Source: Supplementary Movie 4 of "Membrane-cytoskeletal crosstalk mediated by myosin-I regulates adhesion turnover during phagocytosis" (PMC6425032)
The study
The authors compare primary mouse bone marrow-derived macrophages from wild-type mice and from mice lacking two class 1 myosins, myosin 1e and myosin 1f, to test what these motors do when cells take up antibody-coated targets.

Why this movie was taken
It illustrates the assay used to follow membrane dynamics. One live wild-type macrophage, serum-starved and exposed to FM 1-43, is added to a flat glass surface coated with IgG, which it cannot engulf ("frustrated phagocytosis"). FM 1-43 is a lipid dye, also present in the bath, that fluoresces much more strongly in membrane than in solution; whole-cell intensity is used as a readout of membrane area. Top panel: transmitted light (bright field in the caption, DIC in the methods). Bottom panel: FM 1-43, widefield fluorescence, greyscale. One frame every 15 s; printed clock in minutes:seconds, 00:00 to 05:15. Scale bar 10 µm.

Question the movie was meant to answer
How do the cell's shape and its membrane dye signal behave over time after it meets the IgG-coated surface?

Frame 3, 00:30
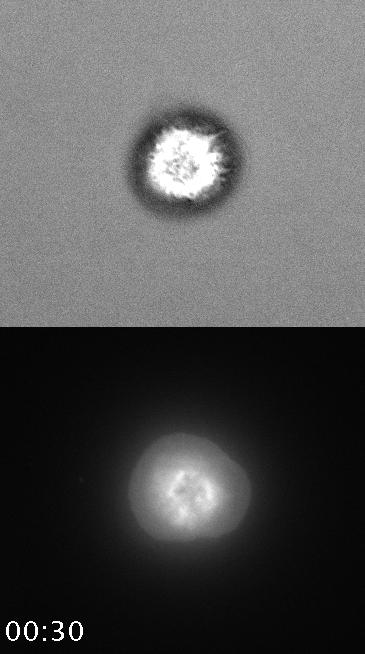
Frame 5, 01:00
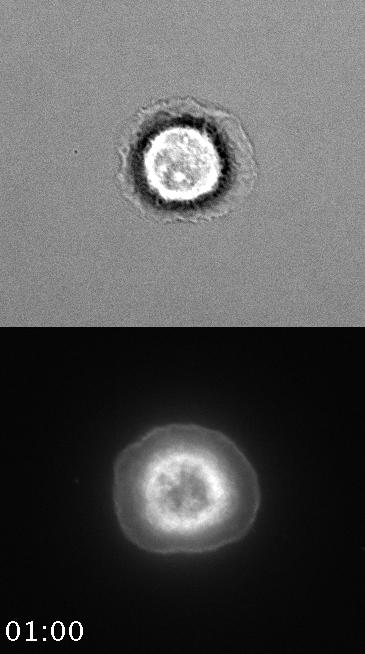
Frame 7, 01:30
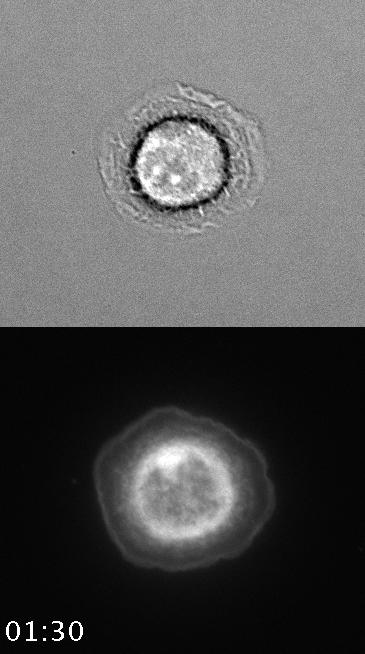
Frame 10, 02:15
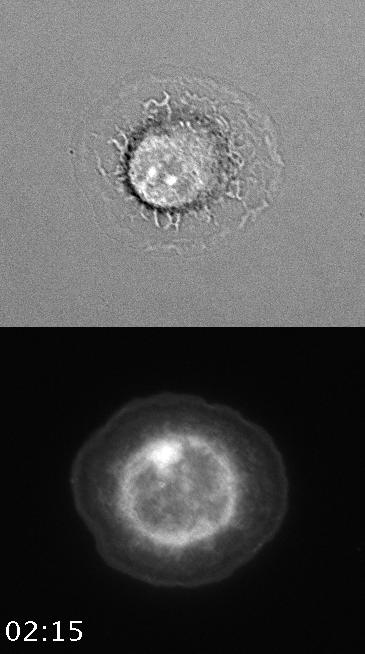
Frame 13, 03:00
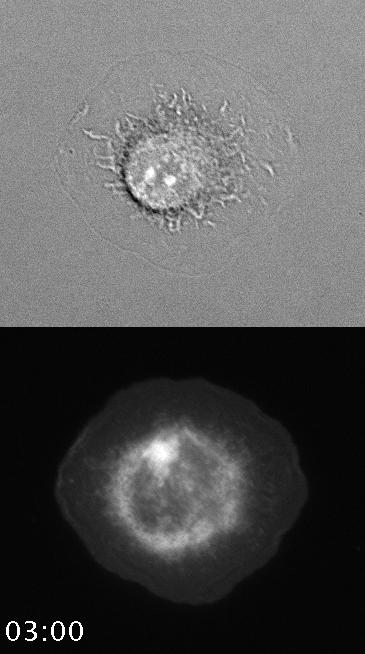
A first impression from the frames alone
Membrane dye levels off while the footprint keeps growing, with no second rise at the stall. Seen: by the earlier measurements, field FM 1-43 signal rises by at most about a third by 02:15, then by about 2%, while the footprint grows by over 40% more. Dye then moves from the body to the sheet, and no late step appears when spreading stops at about 03:30. Known: fusion of unstained vesicles should raise FM 1-43 signal, and other work describes exocytosis supplying spreading phagocytes. Inference: net addition of unstained membrane, if any, came early, and late area came from stained reserve. Alternatively, vesicles already loaded with dye fused, or uptake balanced delivery; neither would show in a whole-cell total. The total also includes the internal patch, so it is not a pure plasma membrane measure. Bleaching could mask a small late rise.

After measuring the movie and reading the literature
One macrophage's footprint doubles, membrane dye barely rises
In the one macrophage filmed, the footprint on an antibody-coated surface doubled after 01:30 while total membrane-dye signal rose only about 6%; smoothing out of folded surface would explain this but was not tested, and the larger dye rise before that is partly an optical effect because blurred light from the round cell fell outside the picture.

What is missing comes first. There is one cell in one movie, with no stained non-spreading control, no z-stack, no fold imaging and no fusion marker. None can be made from the files. What is seen below therefore holds for 1 of 1 cell, and its cause is untested.

A macrophage on a surface it cannot swallow spreads into a thin sheet. Does the extra area come from membrane delivered from inside, or from folds already on its surface? The first reader saw total membrane dye level off while the footprint kept growing.

The late half of that is real in this cell. FM 1-43 signal gains 2.1% between 02:15 and 05:15 (2.7% with a local background) while the footprint grows 42%. The body mask loses light as ground outside the earlier footprint gains it, with a small reversal near 04:15-04:45. The sheet's median brightness stays flat from frame 12, which limits bleaching to about 4%; a second ring measure was not flat and was contaminated by the body rim.

The early half is insecure. The cell starts round and above focus, with about two thirds of its light outside the detected footprint and a halo still measurable 170 pixels out. Adding back the missing tail lowers the rise to 02:15 from 31% to 17-25%, or 13% in a cruder fit. No correction removes it. Unfinished staining may also contribute.

The safest statement starts at 01:30, when the halo fits in view: footprint 990 to 2009 µm2 for 5.7% more dye.

'No second rise' needs softening. Dye gains about 1.3% in the 75 seconds after spreading slows, slightly faster than before. It is too small to call an event.

I infer that late area came mostly from unfolding of stained membrane (0.6). Fusion of pre-stained vesicles, or balanced uptake and delivery, would look identical, and flattening enlarges a footprint without adding membrane.

Supplementary Fig. 4e shows this very cell. In 4f the mean of 67 wild-type cells rises about 9% over the interval in which this cell rises 2% (by eye), so a sharp plateau is not shown to be general. The paper does not plot dye against one cell's footprint. Neither of two other movies opened can repeat the test. The nearest paper opened shows surface wrinkles feeding neutrophil spreading. The macrophage paper behind the assay could not be opened.

What is left as new is one cell's numbers, plus a caution: check that the blurred light of the pre-spread cell is fully collected before normalizing to it.

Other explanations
1) Early rise partly optical (halo outside the field, cell descending). For: halo about 2 grey at 170 px in frame 1, gone there by frame 7; tail correction gives 13-25% instead of 31%. Against: no tail model tried removes the rise, and the 67-cell mean also rises, though by a similar method. Probability that it accounts for at least a third of the early rise: 0.5. The exponential tail removes only about a fifth.
2) Dye still loading early. For: exposure to 10 µg/mL before imaging in 5 µg/mL, described as brief. Untested: no non-spreading control. Probability of contributing: 0.4.
3) Pre-stained vesicles fuse late, or uptake balances delivery. For: a bright internal patch shows some internal dye. Against: nothing specific; a whole-cell total cannot see it. Probability of being a major late source: 0.25.
4) Bleaching hides a late rise. Against: sheet grey 26-28 from frame 12 with dye in the bath. Limit: about 4% could hide, which is larger than the late rise itself. Probability of hiding more than 5%: 0.1.
5) True early exocytosis, as the authors read the assay. For: 13-25% early rise remains after correction. Against: rivals 1 and 2. Probability of contributing: 0.5.

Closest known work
Nearest opened: PMC5575107. Neutrophils hold a wrinkled surface reserve (2.56-fold area) that is lost on spreading (cell body topography index 2.6 to 1.43, n = 3) and phagocytosis. Same: spreading fed by unfolding. Different: neutrophils, photobleaching rather than total dye. It cites a 1981 SEM study of loss of macrophage surface folds after antibody-dependent phagocytosis (not opened).
- PMC6425032 (source, opened by passages): same cell and assay; bending dye curve plotted, no same-cell footprint comparison.
- PMC6471475 (opened): review of wrinkles as the neutrophil reservoir.
- PMC3728925 (opened): epithelial spreading draws on excess membrane; AFM.
- PMC7820182 (opened): review citing Masters 2013 for tension signalling exocytosis in phagocytosis.
- PMC13061334 (opened): model that notes folds and vesicle fusion as membrane reserves but leaves them out.
- PMC8585483 and PMC6089528 (opened): no match for the words searched.
- PMC3718161 (Masters 2013, basis of the assay; not available): its timing was not compared. From memory only, it puts reserve-driven spreading before exocytosis.
- PMC2710839 (not available): title, seen in a check, says area grows with spread area by exocytosis, the contrary case.

Left as new: only the same-cell numbers (footprint x2, dye +5.7%) in one macrophage on IgG.

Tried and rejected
- Background offset as cause of the plateau: 5.0 to 6.3 leaves the late rise at 2.0-2.1%; a local background gives 2.7%.
- Display rescaling: background about 6 throughout.
- Saturation: up to 195 clipped pixels, in frame 8; too few to make the plateau (inference).
- Bleaching as cause: median sheet grey flat from frame 12. A second estimate, the ring at 72-82 px, was not flat (44.1 to 49.4, then 47.7); set aside because the body rim enters it, so bleaching is bounded by one measure only.
- Sheet grey before frame 12 falls from 137 to 30; not read as thinning because body blur overlaps the ring.
- Threshold footprint: early halo gives a falsely large area.
- Tail models disagree (13-25%), so no single early rise is claimed.
- DIC sharpness index drops late (69.2 at frame 20, 56.3 at frame 22), so focus may not be constant in the last frames.
- Late slope change: about 1%, not claimed as an event.
- Four candidate prior-paper ids were not available, and a fifth.

